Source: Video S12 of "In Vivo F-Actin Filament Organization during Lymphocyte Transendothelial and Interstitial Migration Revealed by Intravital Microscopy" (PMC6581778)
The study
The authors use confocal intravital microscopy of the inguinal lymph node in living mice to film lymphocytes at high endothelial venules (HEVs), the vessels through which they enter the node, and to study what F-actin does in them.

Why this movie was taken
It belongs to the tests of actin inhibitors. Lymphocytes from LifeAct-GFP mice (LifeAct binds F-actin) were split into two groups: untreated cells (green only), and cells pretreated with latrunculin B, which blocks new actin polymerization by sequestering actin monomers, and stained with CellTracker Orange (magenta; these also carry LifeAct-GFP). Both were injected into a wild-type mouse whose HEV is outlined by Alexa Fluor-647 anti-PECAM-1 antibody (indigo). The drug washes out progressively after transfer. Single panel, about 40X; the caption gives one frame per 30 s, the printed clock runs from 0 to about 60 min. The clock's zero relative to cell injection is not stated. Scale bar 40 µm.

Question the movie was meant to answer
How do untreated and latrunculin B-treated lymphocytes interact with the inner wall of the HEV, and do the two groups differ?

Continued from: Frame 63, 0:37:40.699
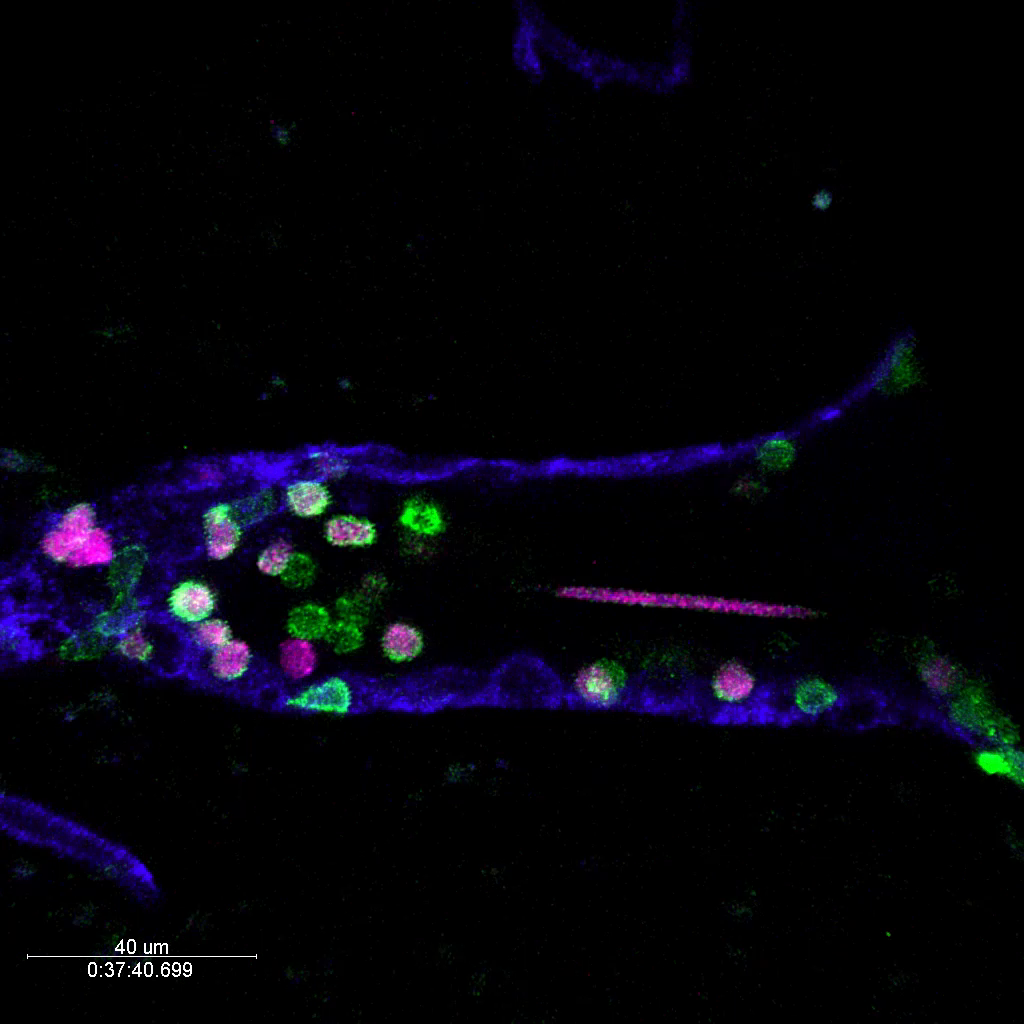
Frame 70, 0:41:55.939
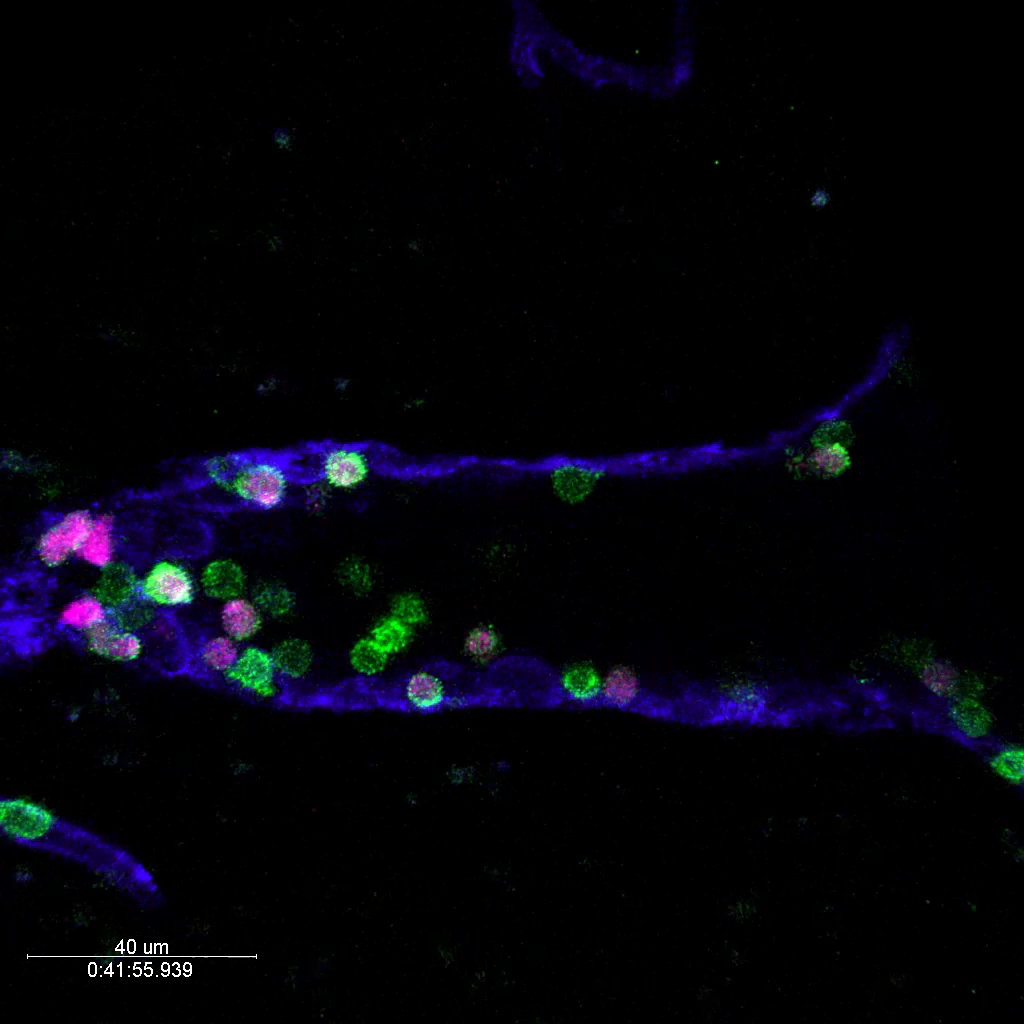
The actin-competent untreated cells and the drug-treated cells now separate most clearly by the direction they travel. The wedge-shaped untreated cell, anchored for most of the movie, flattens along the lower wall and crawls about 13 µm toward the narrow end, at 3 µm/min, with strong, changing LifeAct. A round treated cell in the lumen covers a similar distance the opposite way, steadily and without polarizing. It is therefore probably still slipping under flow, so speed alone does not identify crawling.

Some treated cells look partly recovered. Two with LifeAct rims shift 8–10 µm to the upper PECAM-1 wall, one elongating on the way, then hold there; neither emerges, so this may be early wall engagement or just lodging. The treated cell beside the PECAM-1 ring changes from compact to triangular to a crescent about 10 µm long, edged with LifeAct, but gains little distance. Another stays fixed on the lower wall from 38:17 onward.

Treated-cell accumulation has levelled off at about ten in the narrow end, with losses matching arrivals. The triangular, strongly stained mass there is two touching cells: the earlier crawler and the neighbour it joined. An untreated cell also appears in the neighbouring vessel.

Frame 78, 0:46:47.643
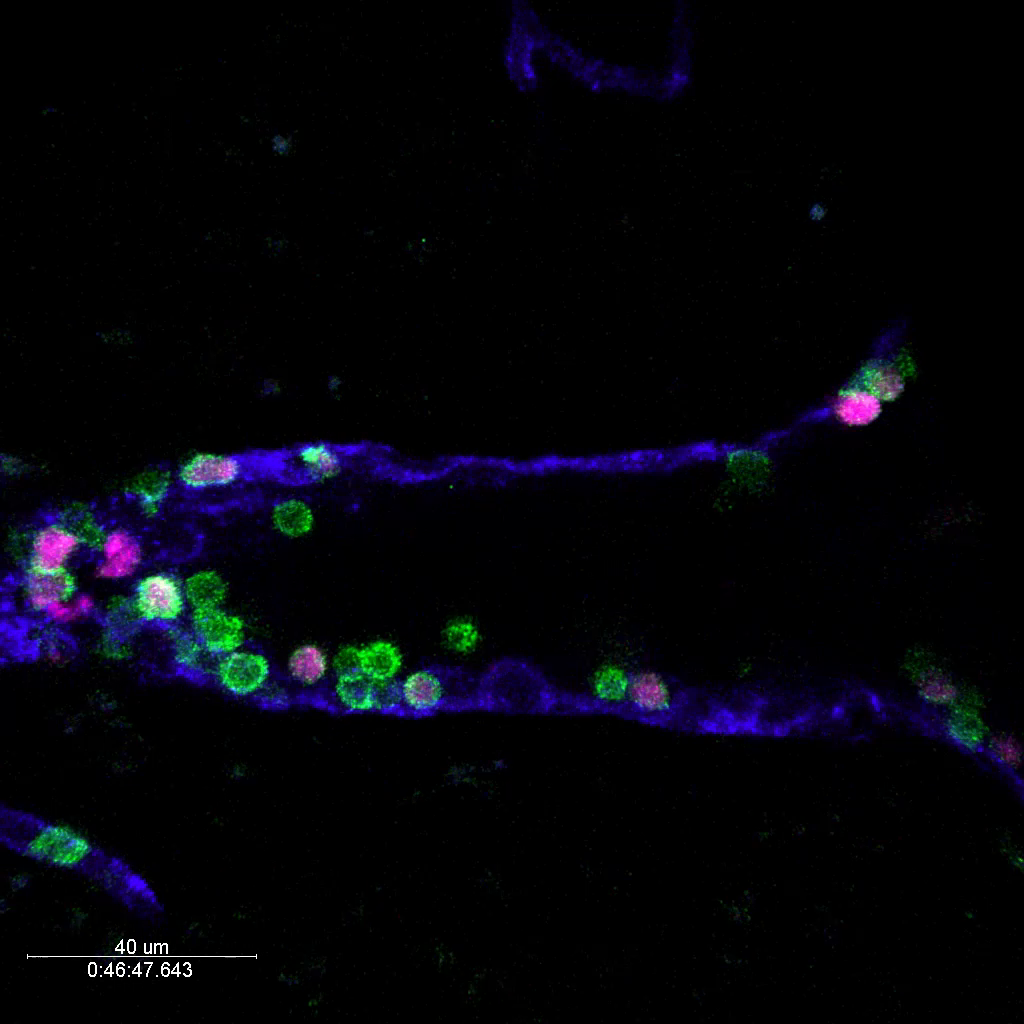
Some latrunculin B-treated lymphocytes are rebuilding polarized actin, probably as the drug washes out, yet none is clearly through the wall. Of the two lodged at the upper PECAM-1 wall, one elongates and advances about 9 µm toward the narrow end, at 2 µm/min. The other shrinks in the optical section while its LifeAct gathers into a wall-facing cap, as if starting to push in; sinking out of focus is the alternative. The crescent-shaped treated cell at the lower edge of the narrow end, still about 10 µm long and edged with LifeAct, moves roughly 13 µm deeper into that end before rounding by 46:11, a further sign of active crawling. Another, strongly stained, bends into a thin crescent, perhaps recovered deformability or squeezing by neighbours. The two touching treated cells separate by 42:32, and the former crawler stays compact.

Other treated cells remain round: one slips about 14 µm toward the wide end, one stays fixed, and losses reduce the narrow-end group to about eight or nine. Slippage is not drug-specific, since an untreated-treated pair drifts 5 µm together. Untreated cells cluster on the lower wall, and a dim one creeps along the outer edge of the upper wall, possibly after crossing out of view.

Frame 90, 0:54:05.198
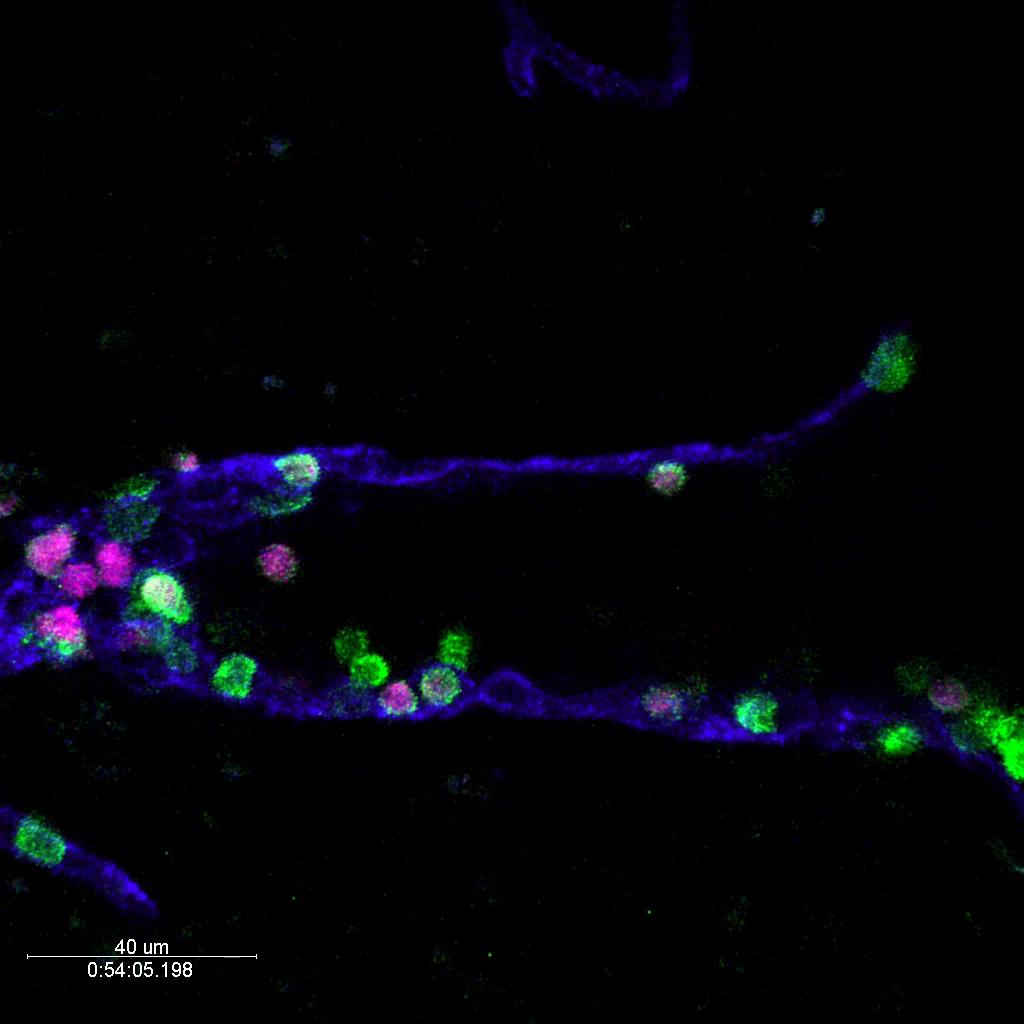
An untreated lymphocyte is probably entering the vessel wall near the wide end, the clearest crossing attempt this interval. A LifeAct-bright cell on the lower wall there from 50:26 elongates across the PECAM-1 line at 51:39 and flattens to about 13 µm along it by 52:52. At 54:05 only a small bright part remains at the outer edge, so exit or focus loss is possible. A similar bright cell, about 22 µm nearer the narrow end from 48:00 to 49:49, disappears just as this one appears; it may be the same cell, carried downstream and recaught. Another untreated cell spreads beneath the upper wall.

One latrunculin B-treated cell, elongated at the upper wall, rounds and shrinks in section while shifting about 5 µm. PECAM-1 curves beneath it, so it now bulges from the outer face of the wall, leaving a small spot there at 54:05. This may be the first treated exit, but no body appears free in the tissue. The cell with the wall-facing LifeAct cap regains a full profile, weakening my idea that it was pushing in; the thin crescent also rounds up, so it was not lasting polarization.

Another round treated cell slips about 16 µm toward the wide end, and a strongly stained one detaches by 51:39 after minutes of holding.

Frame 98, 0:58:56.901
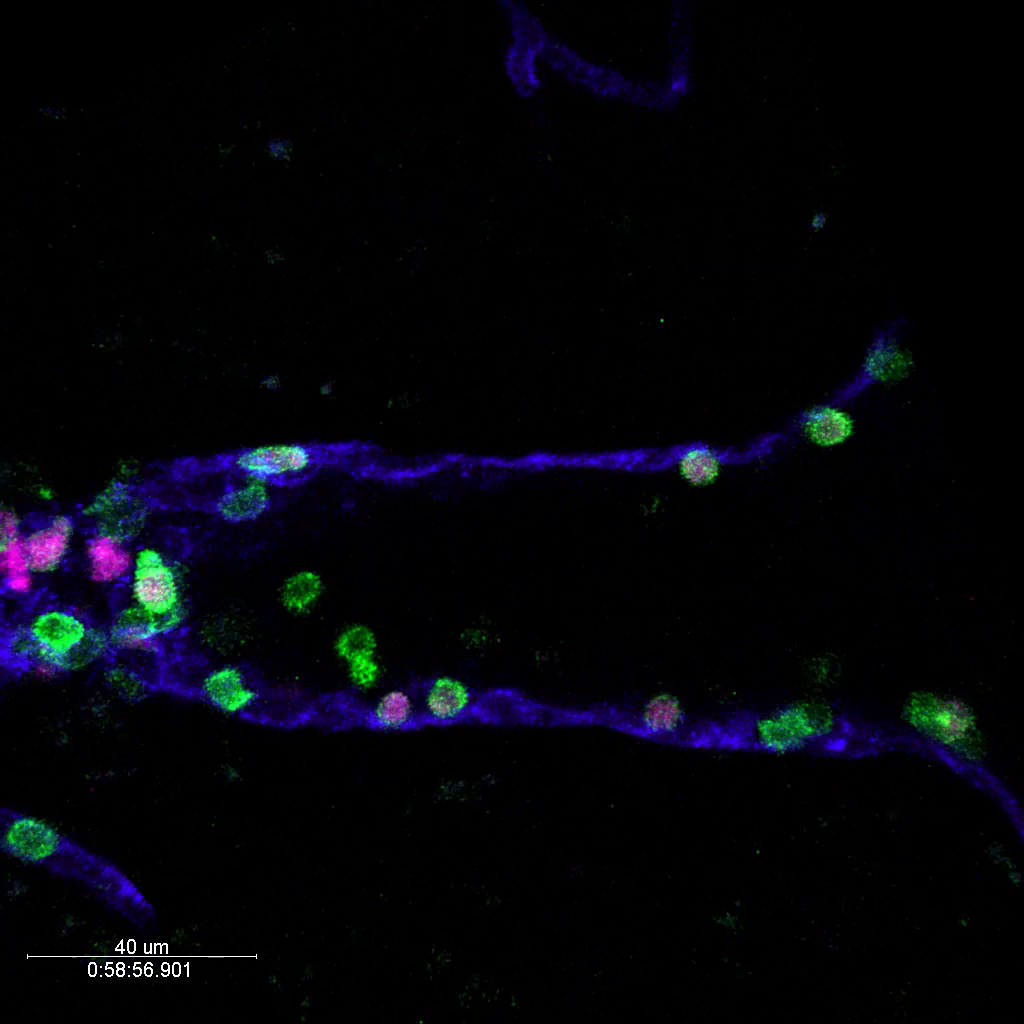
Late in the movie, some latrunculin B-treated lymphocytes again behave as if actin pushes them forward, probably reflecting washout. The treated cell with the wall-facing LifeAct cap, lodged between PECAM-1 lines of the upper wall, extends a LifeAct-rich front toward the narrow end and lengthens to about 12 µm by 58:56, its CellTracker signal lagging behind. An overlapping untreated cell could mimic this, but the gradual elongation favours one polarizing cell entering or moving along the wall. A strongly stained treated cell deforms and moves about 12 µm deeper into the narrow end, opposite to the usual slippage.

Another treated cell, at the far narrow end, lies along the outer edge of the PECAM-1 wall from 55:18 to 58:20, about 10 µm long with a LifeAct-rich tip, then leaves the section. It may be a treated cell that has got out, but its crossing is not seen and an untreated neighbour could supply the tip.

Others remain round: two stay anchored on the lower wall, and one on the upper wall toward the wide end slips about 6 µm. Untreated cells on the lower wall keep reshaping and spreading.

Neither exit suspected by 54:05 is confirmed: the treated spot and the untreated remnant at the wall both fade without a body emerging. Latrunculin therefore spares capture, while clear crossings remain limited to untreated cells.

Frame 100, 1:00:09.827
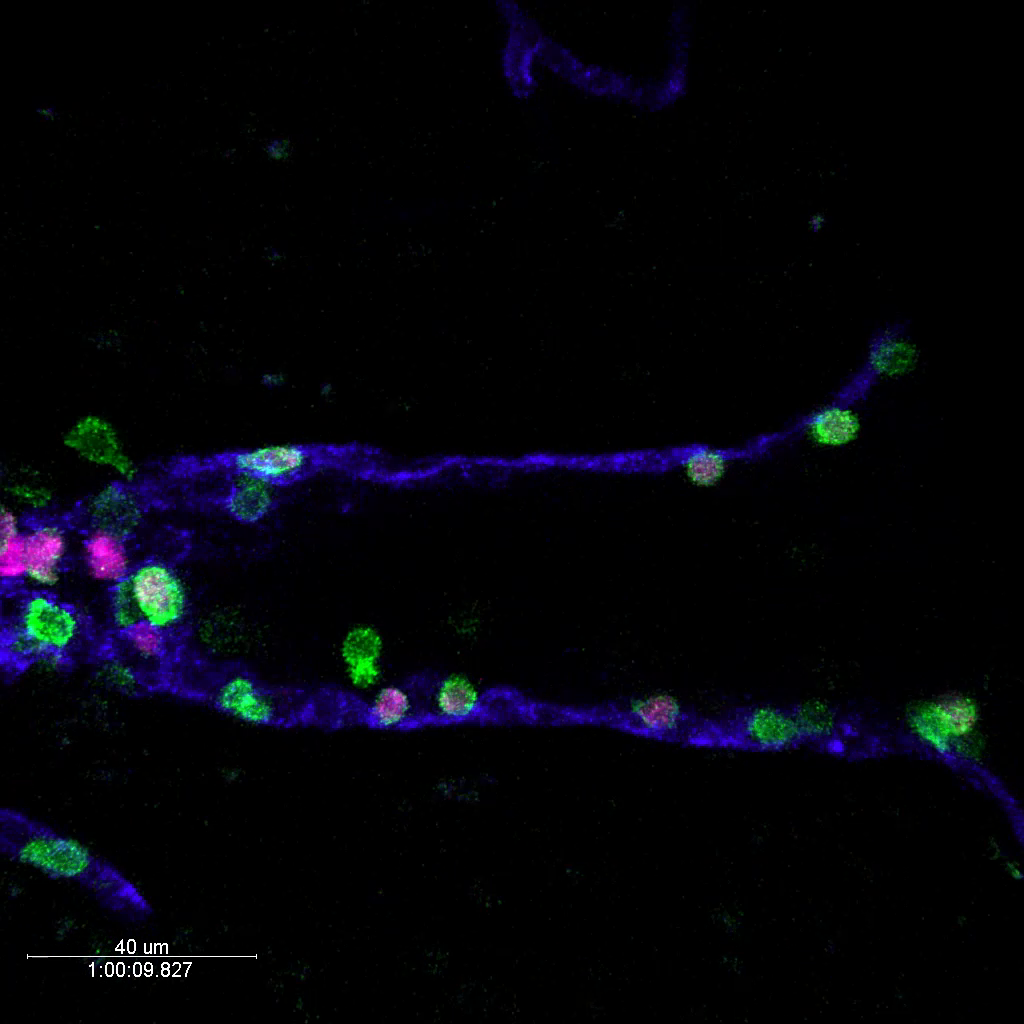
An untreated lymphocyte probably completes another exit, with a motile, front-to-rear shape that no treated cell has shown clear of the wall. At 59:33 it is a dim body just outside the upper PECAM-1 line near the narrow end. By 1:00:09 it has moved about 6 µm farther out, and a tapered tail points back to the wall, probably a uropod still freeing itself. Passage through the wall itself is not seen, so entry from another focal plane is possible. In the neighbouring vessel, an untreated cell elongates and travels about 5 µm, a crawling pace.

Latrunculin B-treated cells show little further recovery. The elongated one at the upper wall stalls without emerging, and the strongly stained one that had moved deeper into the narrow end stops. Three others stay round and nearly fixed on the vessel wall. An untreated cell in the lumen disappears, so holding is not guaranteed by intact actin. The movie ends with capture shared by both groups, followable exits only in untreated cells, and treated cells at most suspected outside.

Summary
The high endothelial venule admits blood lymphocytes in steps: capture, firm arrest, crawling and crossing. From other work, the first steps rely on selectin and integrin bonds, while later ones need new actin assembly. Both groups were already held at 0:00, and both kept arriving and detaching. Untreated cells polarized, reshaped and crawled at about 3–5 µm/min. Probable exits ran from 11:32 to 13:22, from 22:29 to 24:54 (the clearest, with the whole cell passing the PECAM-1 line) and from 35:14 to 37:40 at the wide end. Another cell, seen outside with a tapered tail at 1:00:09, had probably exited. Most latrunculin B-treated cells stayed round, either anchored for minutes or slipping at only a few µm/min. In the narrow end they rose from three or four in the first 13 min to about ten at 40–43 min, then held at about eight. Some elongated and crawled at 2–2.5 µm/min (21:52–29:46, 41:55–46:11) or extended a LifeAct-rich front (to 58:56), probably as the drug washed out, but recovery was uneven and sometimes reversed. A few reached wall pockets or the wall's outer edge (26:44, 54:05, 55:18–58:20), but none was followed out.

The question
The movie answers this partly. Both groups attach to the inner wall, hold for minutes and detach (0:00, 11:32, 46:47), so capture does not need fully active actin polymerization. They differ afterward: untreated cells more often polarize, crawl and probably cross (11:32–13:22, 22:29–25:31, 35:14–37:40, 1:00:09), while treated cells mostly stay round, anchored or slipping (29:46–41:55). The difference is not absolute, since some treated cells elongate and crawl, and some untreated cells stay round, slip or detach. A single plane hides crossings above or below it, injected numbers and time since injection are unknown, and drug washout blurs the groups. Relative capture efficiency and permanent failure to cross remain unsettled.

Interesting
1. Several untreated cells crawled toward the narrow end, though one crawled away from it (4:15–7:17), whereas round treated cells usually slipped toward the wide end. If flow runs toward the wide end, intact actin may support upstream crawling, as T cells show on ICAM-1 in vitro (PMC6527389). Most of the long scan streaks tilt the same way, which would fit that flow if lines are scanned downward. Moderate confidence in the slippage, low for flow direction and for upstream crawling. Test: track flowing beads and block LFA-1.

2. Treated cells accumulated in the narrow end, where untreated cells also gathered. Low shear, branching or locally high chemokine could trap cells that cannot move on. Some treated cells there sat within a PECAM-1 ring, perhaps a wall pocket, so partial entry may need less actin than leaving. Moderate confidence in the accumulation, low for its cause. Test: map flow, CCL21 and ICAM-1 there, in three dimensions.

3. Several treated cells showed a LifeAct rim yet stayed round, so a cortex may persist or return before polarity does. Round, newly arrived untreated cells show a similar rim, so it may mark the unpolarized state rather than recovery. Low to moderate confidence: strong CellTracker may mask LifeAct, and overlapping cells may mimic rims. Test: follow single cells after washout with separate dyes and phalloidin staining.

